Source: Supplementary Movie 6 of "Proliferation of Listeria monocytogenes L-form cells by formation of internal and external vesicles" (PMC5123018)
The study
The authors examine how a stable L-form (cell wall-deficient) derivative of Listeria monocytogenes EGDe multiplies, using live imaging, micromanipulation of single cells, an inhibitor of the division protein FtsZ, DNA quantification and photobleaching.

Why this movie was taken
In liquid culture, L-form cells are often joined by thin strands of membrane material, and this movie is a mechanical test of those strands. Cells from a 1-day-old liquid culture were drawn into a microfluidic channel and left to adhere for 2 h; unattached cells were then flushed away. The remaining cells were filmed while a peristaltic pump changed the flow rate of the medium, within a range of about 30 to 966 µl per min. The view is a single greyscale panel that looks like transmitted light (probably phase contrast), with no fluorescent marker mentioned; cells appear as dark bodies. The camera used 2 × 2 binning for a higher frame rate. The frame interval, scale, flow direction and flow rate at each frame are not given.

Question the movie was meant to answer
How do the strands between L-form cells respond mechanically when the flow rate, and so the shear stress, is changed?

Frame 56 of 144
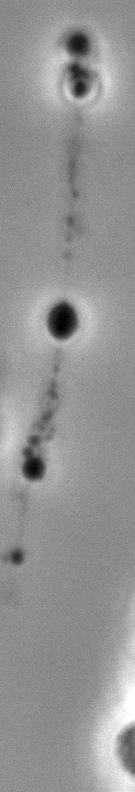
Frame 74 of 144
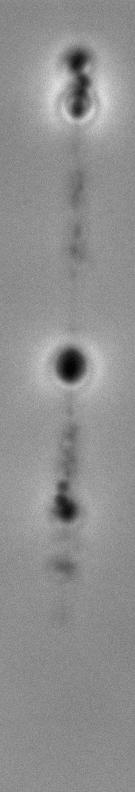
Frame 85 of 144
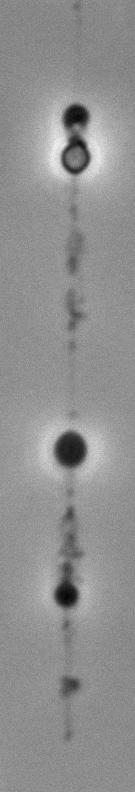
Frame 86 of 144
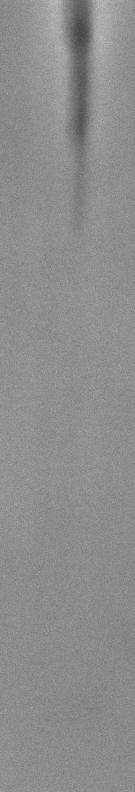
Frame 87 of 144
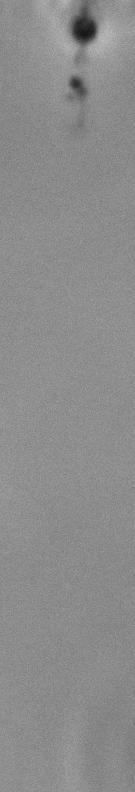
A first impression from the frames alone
Most progressive lengthening of the first link comes from the thin half next to the large cell; the beaded half saturates. Seen in frames: a side-bead or side-arm near mid-link can be followed, with some identity risk, as an internal marker. By eye from the contact sheets, the vesicle-to-marker half stays near one length under load, only about a tenth longer at frames 78-119 than at 54-62. The marker-to-large-cell half roughly doubles from frame 54 to 119, then shortens in the final recoil. Inference: the link is not one uniform spring. A thin tether emerging at the large cell could draw lipid from that cell or from nearby beads, while the beaded half unfolds to a limit. Established knowledge: a thin fluid tether can lengthen a lot while taking little area from a cell, so the unchanged large-cell size does not exclude it as the source.

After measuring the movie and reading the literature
Membrane strand stretches unevenly between its beads
When flow pulls on one membrane strand joining two wall-less bacteria, two beaded stretches keep their length while thinner parts between them lengthen, so the strand is not a uniform spring, but the lengthening is not confined to the half beside the large cell.

Two wall-less Listeria cells are joined by a membrane strand carrying small beads, and flow pulls the downstream cell away. The first reader proposed that most lengthening comes from the thin half beside the large cell while the beaded half saturates, perhaps with lipid drawn from the cell.

What cannot be tested comes first. No other movie applies flow, there is no membrane dye, and flow per frame is not given. The evidence is one link, with a coarse look at a second.

The reader's measurement reproduces with the side bead: the cell-side part grows from 58-79 px (frames 54-58) to 142 px (119), the other part from about 141 to 150. But that bead hangs on a loose arm and shifts about 10 px against its own cluster. In frames 113-121 it assigns 83% of the extension to the cell side with 47% of the length; a backbone bead assigns 56% with 53%. Another backbone bead leaves a borderline excess, 56% with 43%.

A finer unevenness survives hand picking and template tracking. The stretch from the bulge to the bead above it takes almost no extension in 3 of 3 loadings and little in 1 of 1 recoil, although it is about a fifth of the link. The segment just below the bulge takes 32-51% with 13% of the length in 2 of 2 loadings. The neck at the large cell takes 33-41%, clearly above its length share in only 1 of 2. So this link is not a uniform spring, and much of the extension arises away from the large cell.

Several measurements speak against a tidy rule. The uppermost neck falls below its share in frames 113-121. The recoil of the cell side is nearly proportional. A slow rise of the cell-side part across cycles remains (143 to 196 px). In the second link the neck at the large cell did lengthen more than the beaded rest, which suits either reading.

Beads change too. The lower ones fade into a thicker tube at frames 111 and 122-144, but beads are present at similar short lengths in frames 54 and 91, so tension-driven pearling, known for membrane tubes, is only a possibility here. Membrane source is undecided: cell area is flat but insensitive, and darkness budgets are too noisy.

The paper reports end-to-end stretch only, and its supplement, read in full, adds none. Flow-stretched tethers are known in T. cruzi. What is left is a single-link case of uneven stretch along a beaded strand; the one-sided claim is mostly not supported.

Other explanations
(A) Tether drawn from the large cell only (first reader). For: C-b2 is the largest single contributor in frames 113-121 (0.39-0.41); C-U rises across cycles (143 to 196); in the second link the neck at the large cell grows more (51 to 64 px against 63 to 69). Against: a-U and T-E, not touching the large cell, supply 45-67% by hand picks and 43-68% by template. As sole mechanism 0.1; as one contributor 0.4.
(B) Lipid recruited from beads into necks. For: bead number and form change between loads. Against: where beads fade clearly (111, 122-144) it is on unloading. Darkness budgets are too noisy. 0.25.
(C) Side-arm swing explains much of the apparent one-sided stretch. For: S gives 0.83, a gives 0.56 in the same frames. Against: lo still gives a borderline excess (0.56 against 0.43) and the across-cycle C-U rise remains. 0.7.
(D) Focus or tilt. Against: main shares are measured in frames 94-121, in focus, with template scores 0.88-1.00. 0.1 for the shares; higher for comparing frame 54 with 119.
(E) Uniform elastic spring. Against: U-T. 0.05.
(F) U-T is simply one structure (bulge with attached bead), so its rigidity says little of the strand in general. For: a single stretch in one link. 0.4, not separable from the preferred reading here.

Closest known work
Nearest opened: PMC10032539 (passages), T. cruzi nanotubules that lengthen with shear in a flow chamber and retract, consistent with membrane tether extension. Same: flow-driven reversible membrane tether extension. Differs: tether to a surface, no segment-by-segment strain along a beaded link, not bacterial.
PMC7018976 (passages): theory of beads on nanotubes; cites tension-driven pearling (Bar-Ziv and Moses 1994). Differs: no measured strain.
PMC13627768 (passages): review of reversible pearling. Differs: mitochondria, no flow.
PMC7666715 (opened by keyword): no match.
PMC8230032 (abstract only): neutrophil tethers in flow.
Left as new: segment shares of extension in one beaded L-form link under flow.

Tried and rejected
Integrated phase darkness as a material budget: totals scatter from about 22,000 to 44,000 and depend on the path followed; no budget possible. Large-cell area: flat but insensitive to tube-scale loss. Side bead as marker: moves against the backbone. Frame 112 dropped from final regressions (identity uncertain). Bead identity not sustained across cycles. Frames 54-76 not used for shares (focus). A general rule that every bare neck takes more than its length share: rejected, T-E and C-b2 do so clearly in at most 1 of 2 loadings. Tension-linked pearling as the main mechanism: lowered, because beads are also present at short link length in frames 54 and 91.

